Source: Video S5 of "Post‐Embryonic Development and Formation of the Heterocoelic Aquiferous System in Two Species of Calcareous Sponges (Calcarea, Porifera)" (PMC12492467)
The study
The authors collect larvae released by two calcareous sponges, let them settle in dishes, and follow metamorphosis and the formation of the aquiferous (water-canal) system using live microscopy and fixed specimens.

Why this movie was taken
It is a close-up of live choanocytes, the collared, flagellated cells of sponges, in a juvenile Paraleucilla magna about 6 h after larval settlement. The animal is wild-collected and untreated, with no stain or fluorescent marker; the grey image is differential interference contrast (DIC) on an inverted microscope, so contrast reflects optical differences, not a labelled molecule. It is a single panel, preceded by a text title card that is not part of the recording. The caption calls it real time and the card gives 20 frames per second. The clock at upper left gives elapsed time and reads 00:00:19 in the last frame, taken here as 19 s. No scale bar is seen in the frames supplied.

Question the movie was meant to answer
Are flagella of choanocytes at this stage moving, and if so, how does the movement compare from cell to cell in timing and direction?

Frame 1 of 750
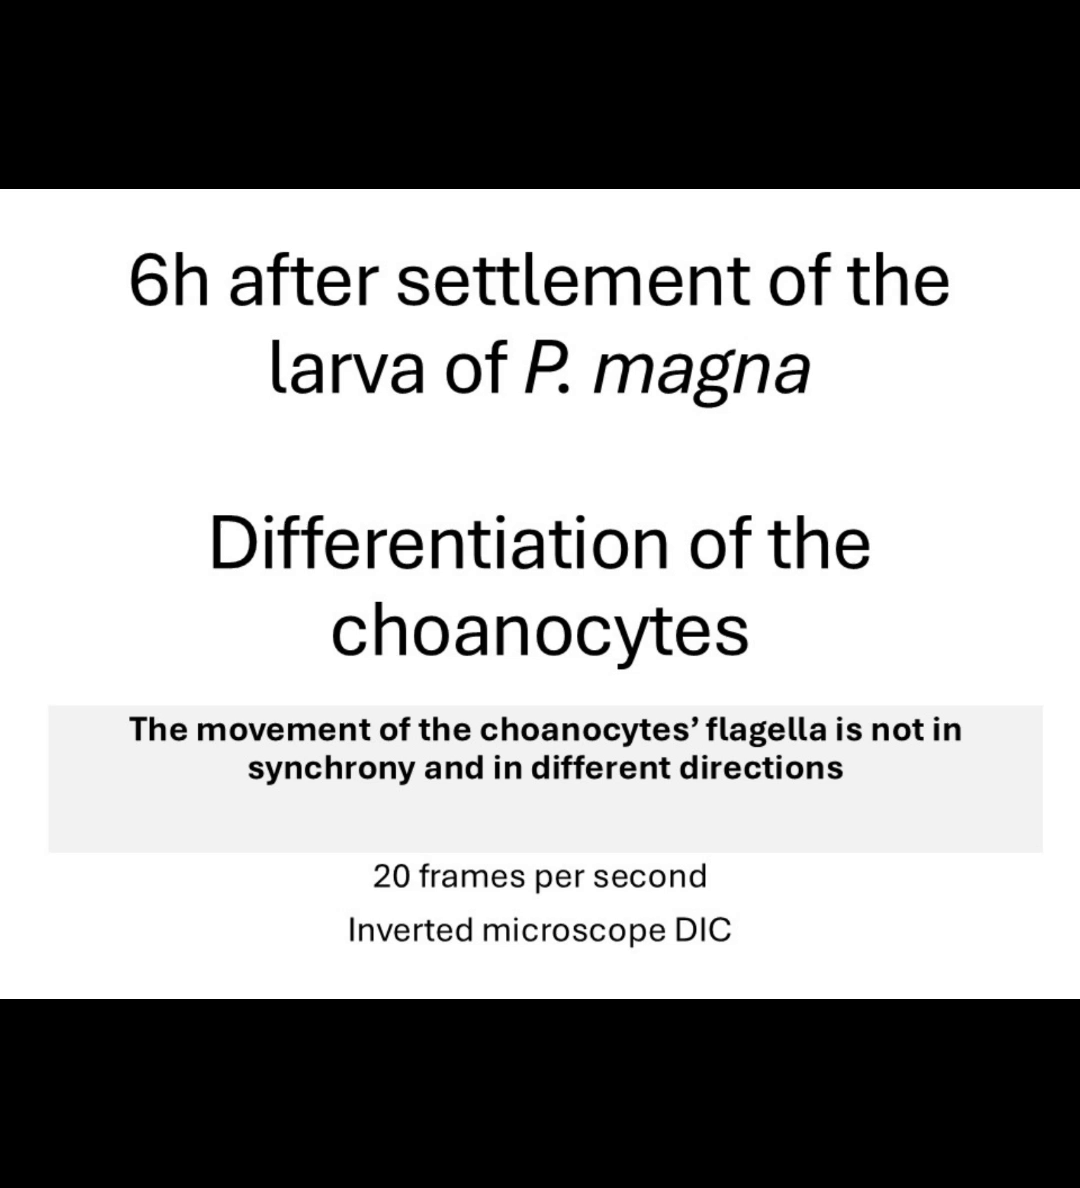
The system is a juvenile calcareous sponge building its water pump, though this opening frame is a title card, so no cell can be judged yet. In related calcareous sponges with amphiblastula larvae, the larva's flagellated cells move inside around settlement and give rise to choanocytes, while other larval cells form the outer covering. A mature choanocyte carries one flagellum encircled by a collar of actin-filled microvilli. Dynein motors slide the flagellum's microtubules to send bends from base to tip, and the resulting flow draws water through the collar, which traps food particles. Choanocytes together line the chambers that drive water through the canals.

At 6 h the card describes these cells as differentiating, so flagella may already beat before a complete canal system exists to carry the flow; this movie alone cannot establish that. The recording asks whether each cell drives its own flagellum or whether neighbours share timing and direction. The card states the authors' answer, unsynchronised and in different directions, which the live frames must still support. In other sponges choanocyte flagella often beat at several to tens of hertz, so 20 frames per second may misrepresent true beat frequency.

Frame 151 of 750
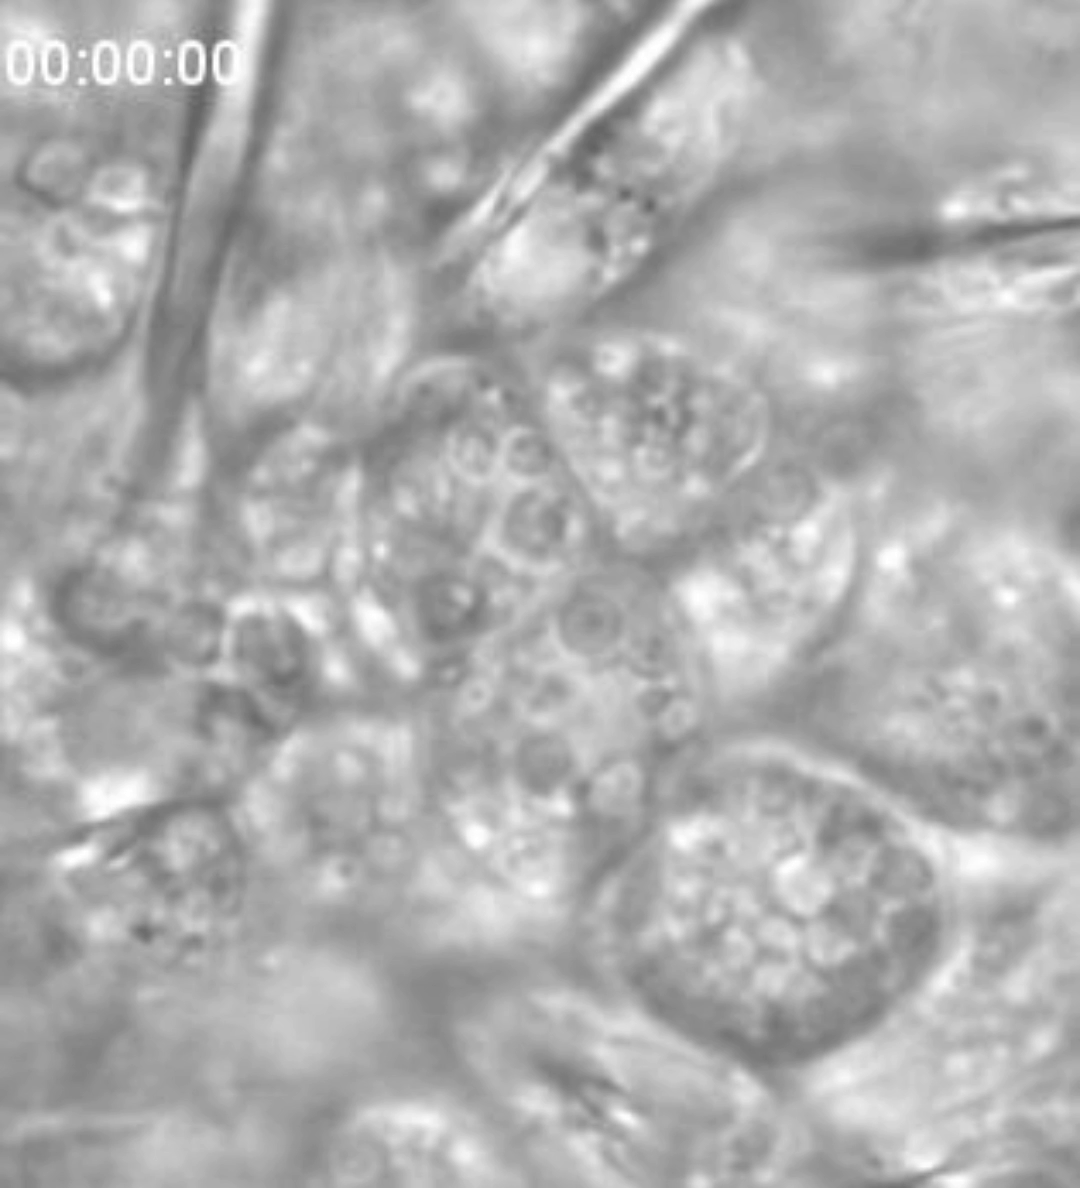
The juvenile appears to be building its skeleton while its choanocytes differentiate: rounded, granule-rich cells pack together, and long tapering, highly refractile rods between them are probably young calcite spicules. In calcareous sponges, sclerocytes secrete calcite into a sealed space between cells; the granular cell lying along one rod may be a sclerocyte, but position alone cannot identify it.

Several central cells hold smooth round bodies, which could be nuclei, vacuoles or yolk-like reserves. Stores inherited from the larva would make sense, since an animal without a working pump probably cannot yet filter-feed. The large, sharply bounded body beside them is crowded with vesicle-like inclusions, and may be one storage-rich cell or a compact cell cluster.

No collar or flagellum can be identified confidently here. This is the first live moment, with the clock at zero, so it cannot yet show whether flagella beat or how neighbours compare.

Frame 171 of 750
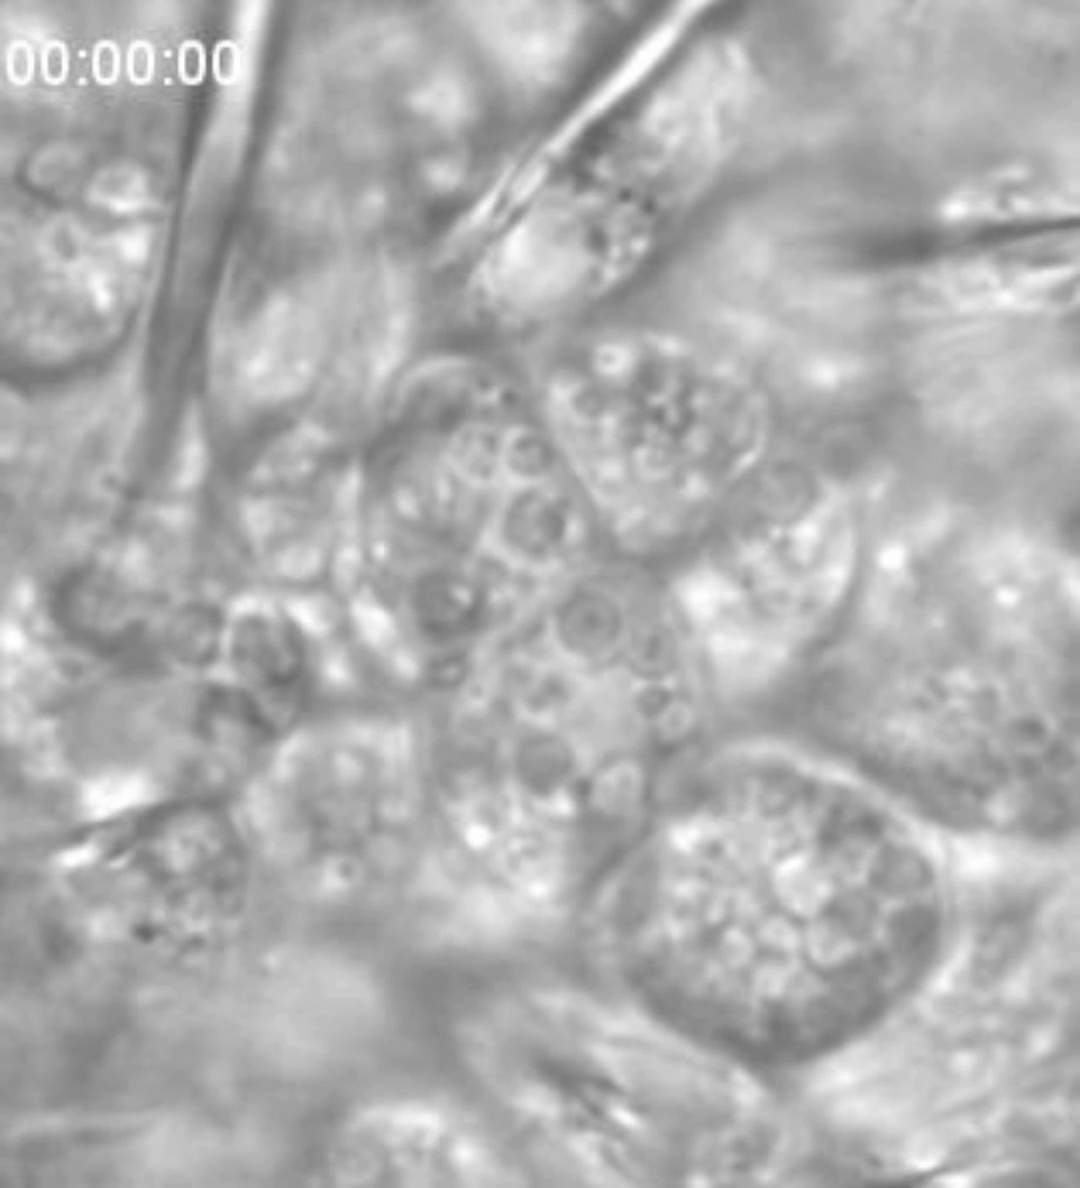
The juvenile's tissue holds its arrangement over this interval, less than a second by the clock: the spicules, the granular cells and the large inclusion-filled body keep their positions and outlines. That is expected, because sponge cells crawl and reshape over tens of seconds to minutes, whereas a flagellum completes a beat in a fraction of a second.

The central cells show no local flicker above the image noise, and their inclusions and borders stay put. So no beating flagellum crosses this plane, which is crowded with vesicles and spicules and is probably the basal part of the cells. Flagella arise at the opposite, apical end, so they could be beating out of focus; their timing and direction cannot yet be compared.

One central round body has a concentric inner spot, which makes it probably a nucleus with its nucleolus rather than a storage vacuole.

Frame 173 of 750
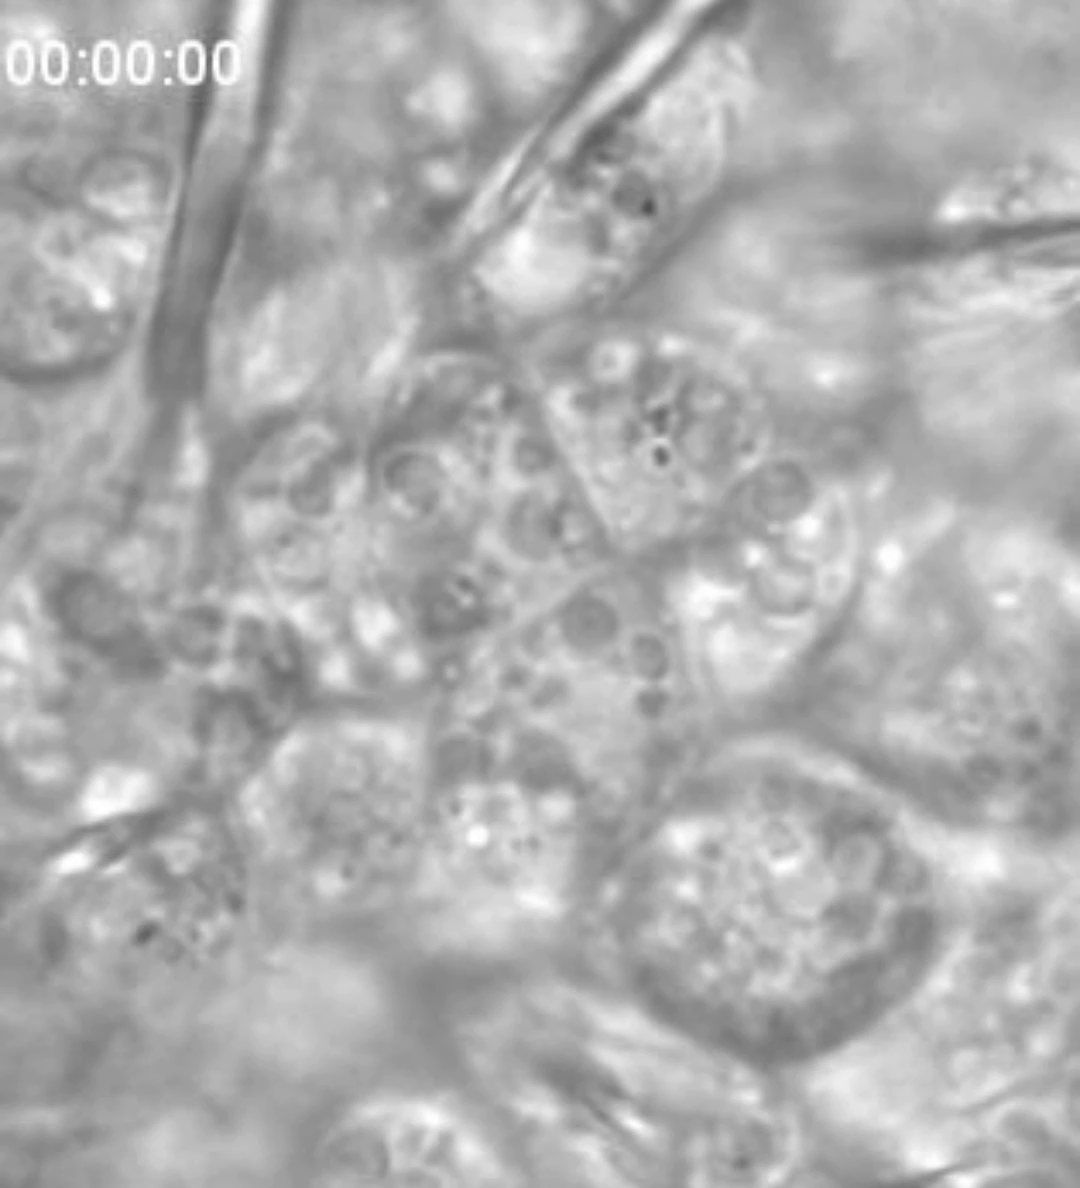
The choanocyte-region cells most likely did not rearrange here; a slightly different depth of the same tissue has come into focus. Round bodies become sharp in several cells at once, within about a tenth of a second, while the spicules and the large inclusion-filled body stay in place. Cytoplasmic transport could not reorganise so many cells together that quickly, and beating flagella would not make vesicles appear inside them.

The new plane shows that smooth round inclusions are spread through the depth of these cells, which fits larval reserves still being held, though this view cannot separate yolk from vacuoles. Two central neighbours now show a crisper, straight shared border, suggesting they are pressed tightly together.

The concentric body I called a probable nucleus now looks nearly uniform, so its inner spot may have been a focus-dependent ring around a vesicle, and that identification is weaker. No flagellar shaft is visible, so beating remains untested.

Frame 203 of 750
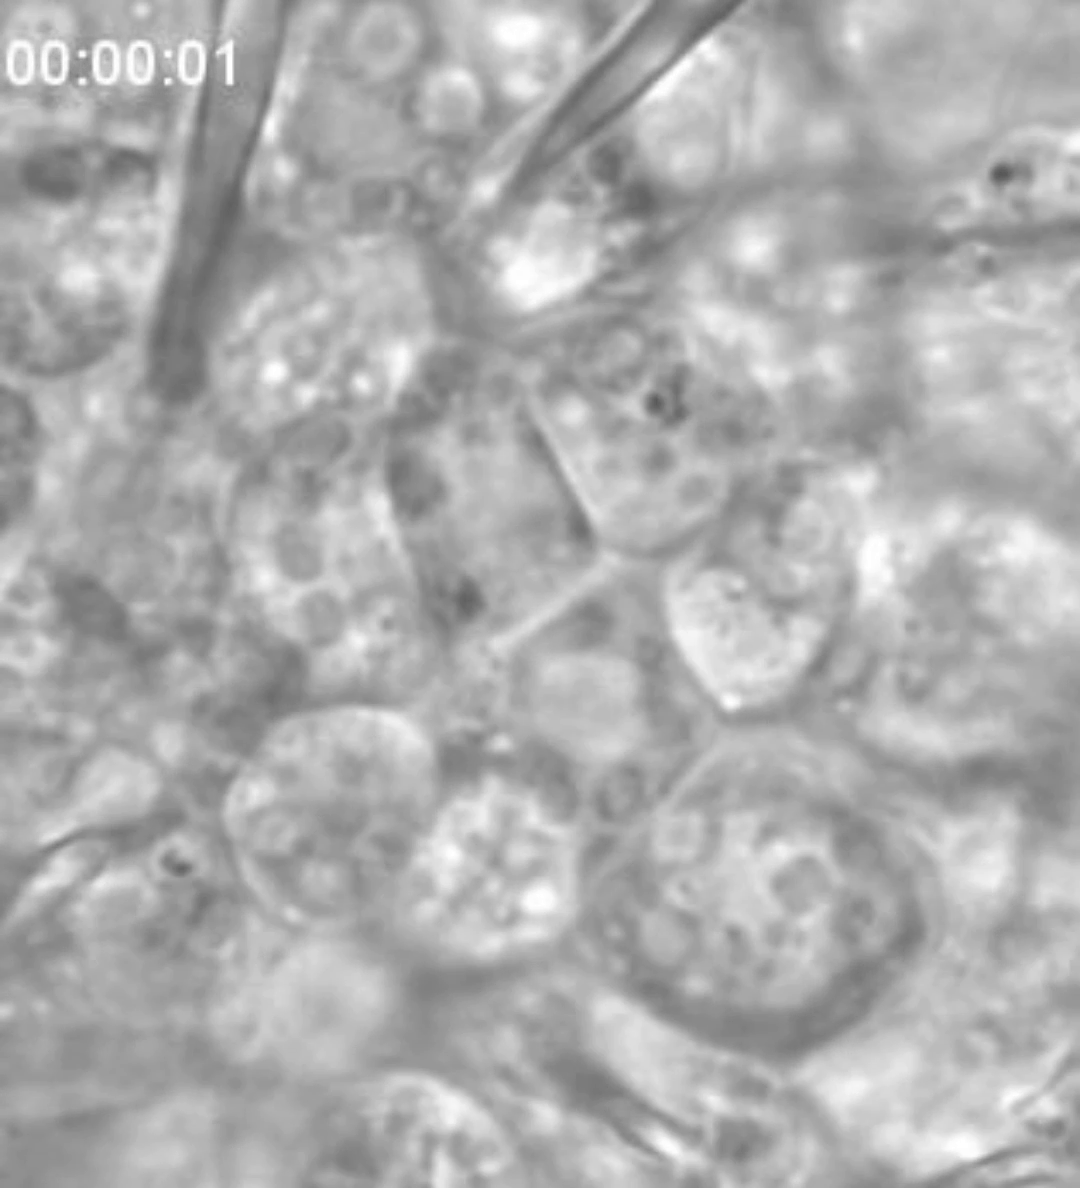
The central cells are packed like an epithelium, pressed flat against one another. As focus moves deeper or shallower over about 1 s, straight borders sharpen between neighbours and meet near a shared corner, while the spicules stay in place. These borders keep their line and never bend, so they are cell contacts rather than flagella. Such packing would suit cells that must later form a continuous pumping layer, though contact alone does not identify them as choanocytes.

The inclusions are unevenly distributed within cells: the four-sided central cell now shows a smooth interior with round bodies along its edges, and its lower neighbour shows a pale, smooth body. Either could be a nucleus or a large vacuole. In calcaronean sponges such as Paraleucilla, the choanocyte nucleus lies apically beside the flagellar base, so focus may be nearing that end, but this is a guess.

No flagellum or collar is distinguishable yet, so beating remains untested.

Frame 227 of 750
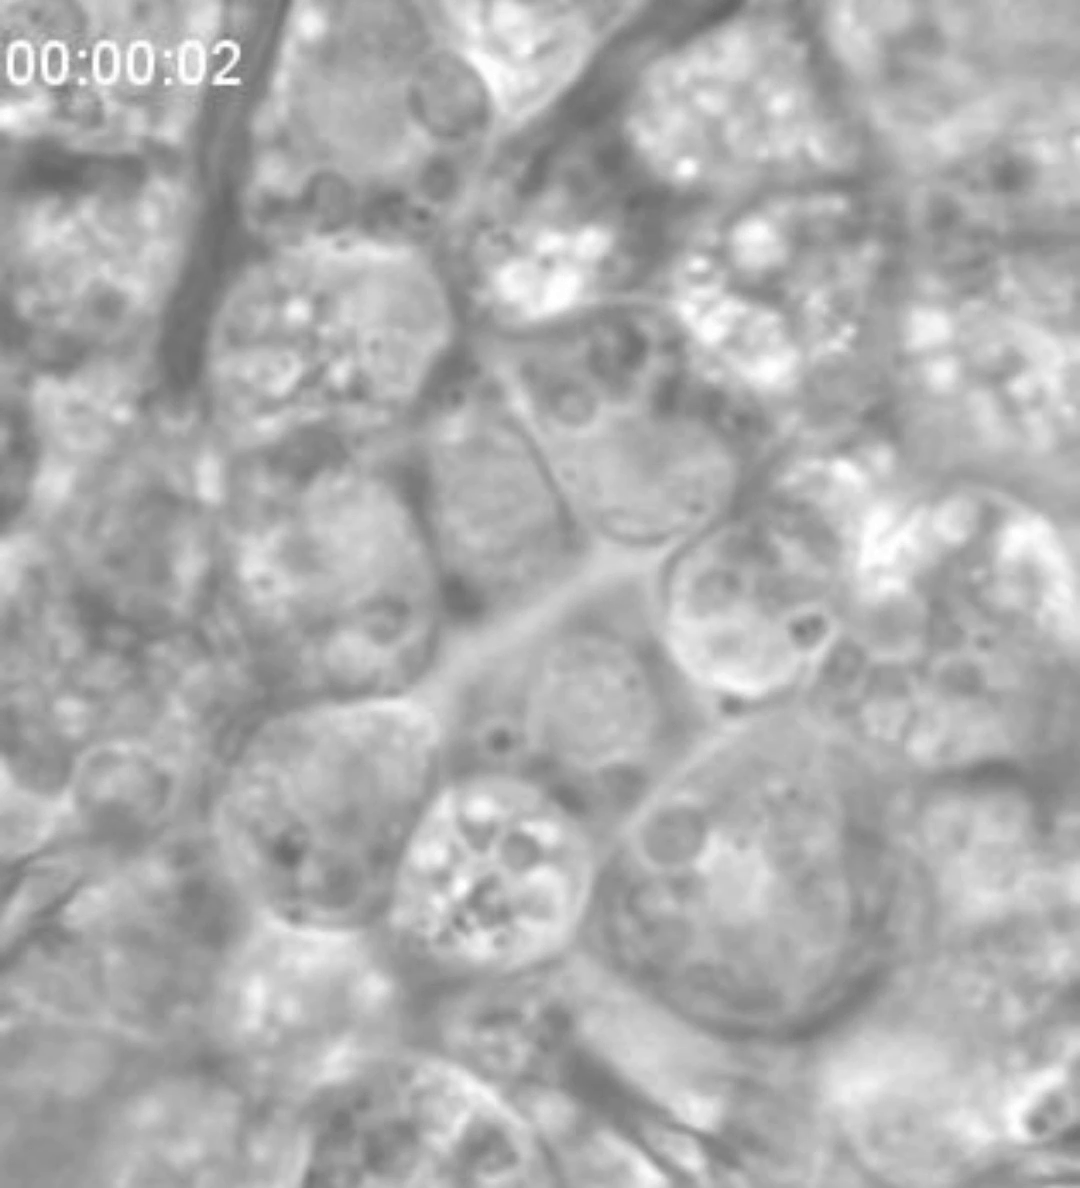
The central cells appear to border a narrow space, perhaps the beginning of a choanocyte chamber. As focus moves over about 0.8 s, the bright line below the four-sided cell broadens steadily into a pale cleft that runs between cells on both sides. That corrects my last note: this border is a gap at this depth, not a tight contact. The cells probably did not pull apart, because spicules and inclusions change sharpness at the same time.

The cells beside the cleft also look polarised. The four-sided cell and its lower neighbour each show a large, finely textured oval body, and the upper neighbour a similar dome-shaped one close to the cleft, with its darker vesicles gathered at the far end. These bodies are probably nuclei; apical nuclei facing a lumen would fit calcaronean choanocytes, with leftover reserves kept basally. A mesohyl space remains possible.

No flagellum can be followed in the cleft, so beating is still untested.

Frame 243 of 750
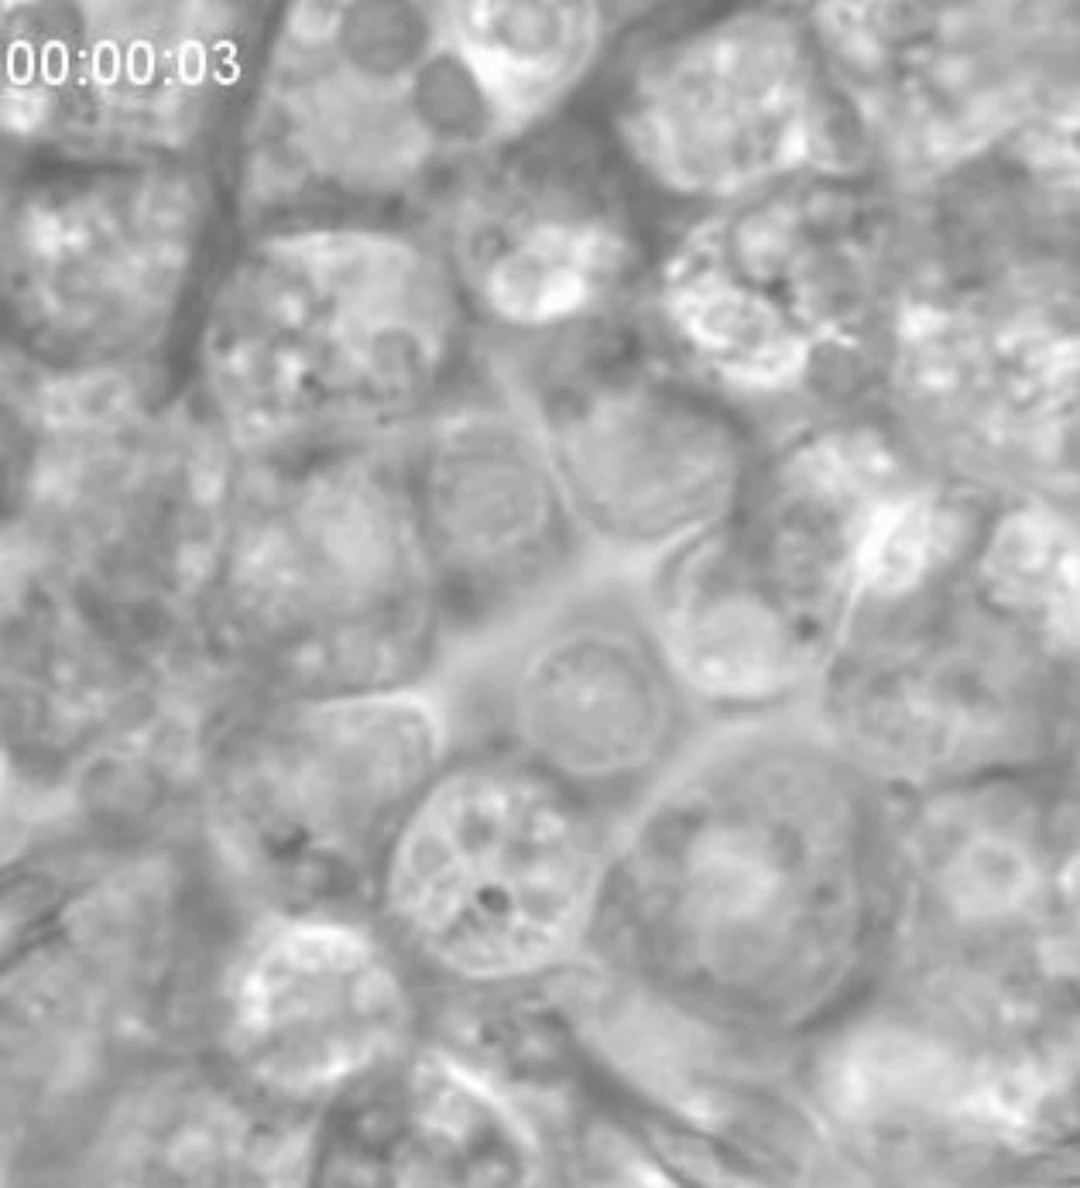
The space around the central cells now looks like a branching network rather than one simple chamber. As focus moves for about half a second, the pale cleft stays in place, and similar pale gaps sharpen between the four-sided cell and its upper neighbour and along the edge of the large inclusion-filled body. This weakens my chamber reading: these may be gaps in a loosely joined cell layer, or mesohyl, the matrix-filled space between sponge cell layers.

The cell below the cleft now shows a crisp round body with a double rim and a small bright centre. It is probably a nucleus with a nucleolus, since cytoplasm surrounds it. A collar seen end-on around its flagellum would also give a ring with a central dot, so that remains possible.

A thin straight line appears beside the bright granular cell to the right of the cleft. It holds its line without bending, so a membrane edge or spicule fits as well as a flagellum, and beating is still unproven.

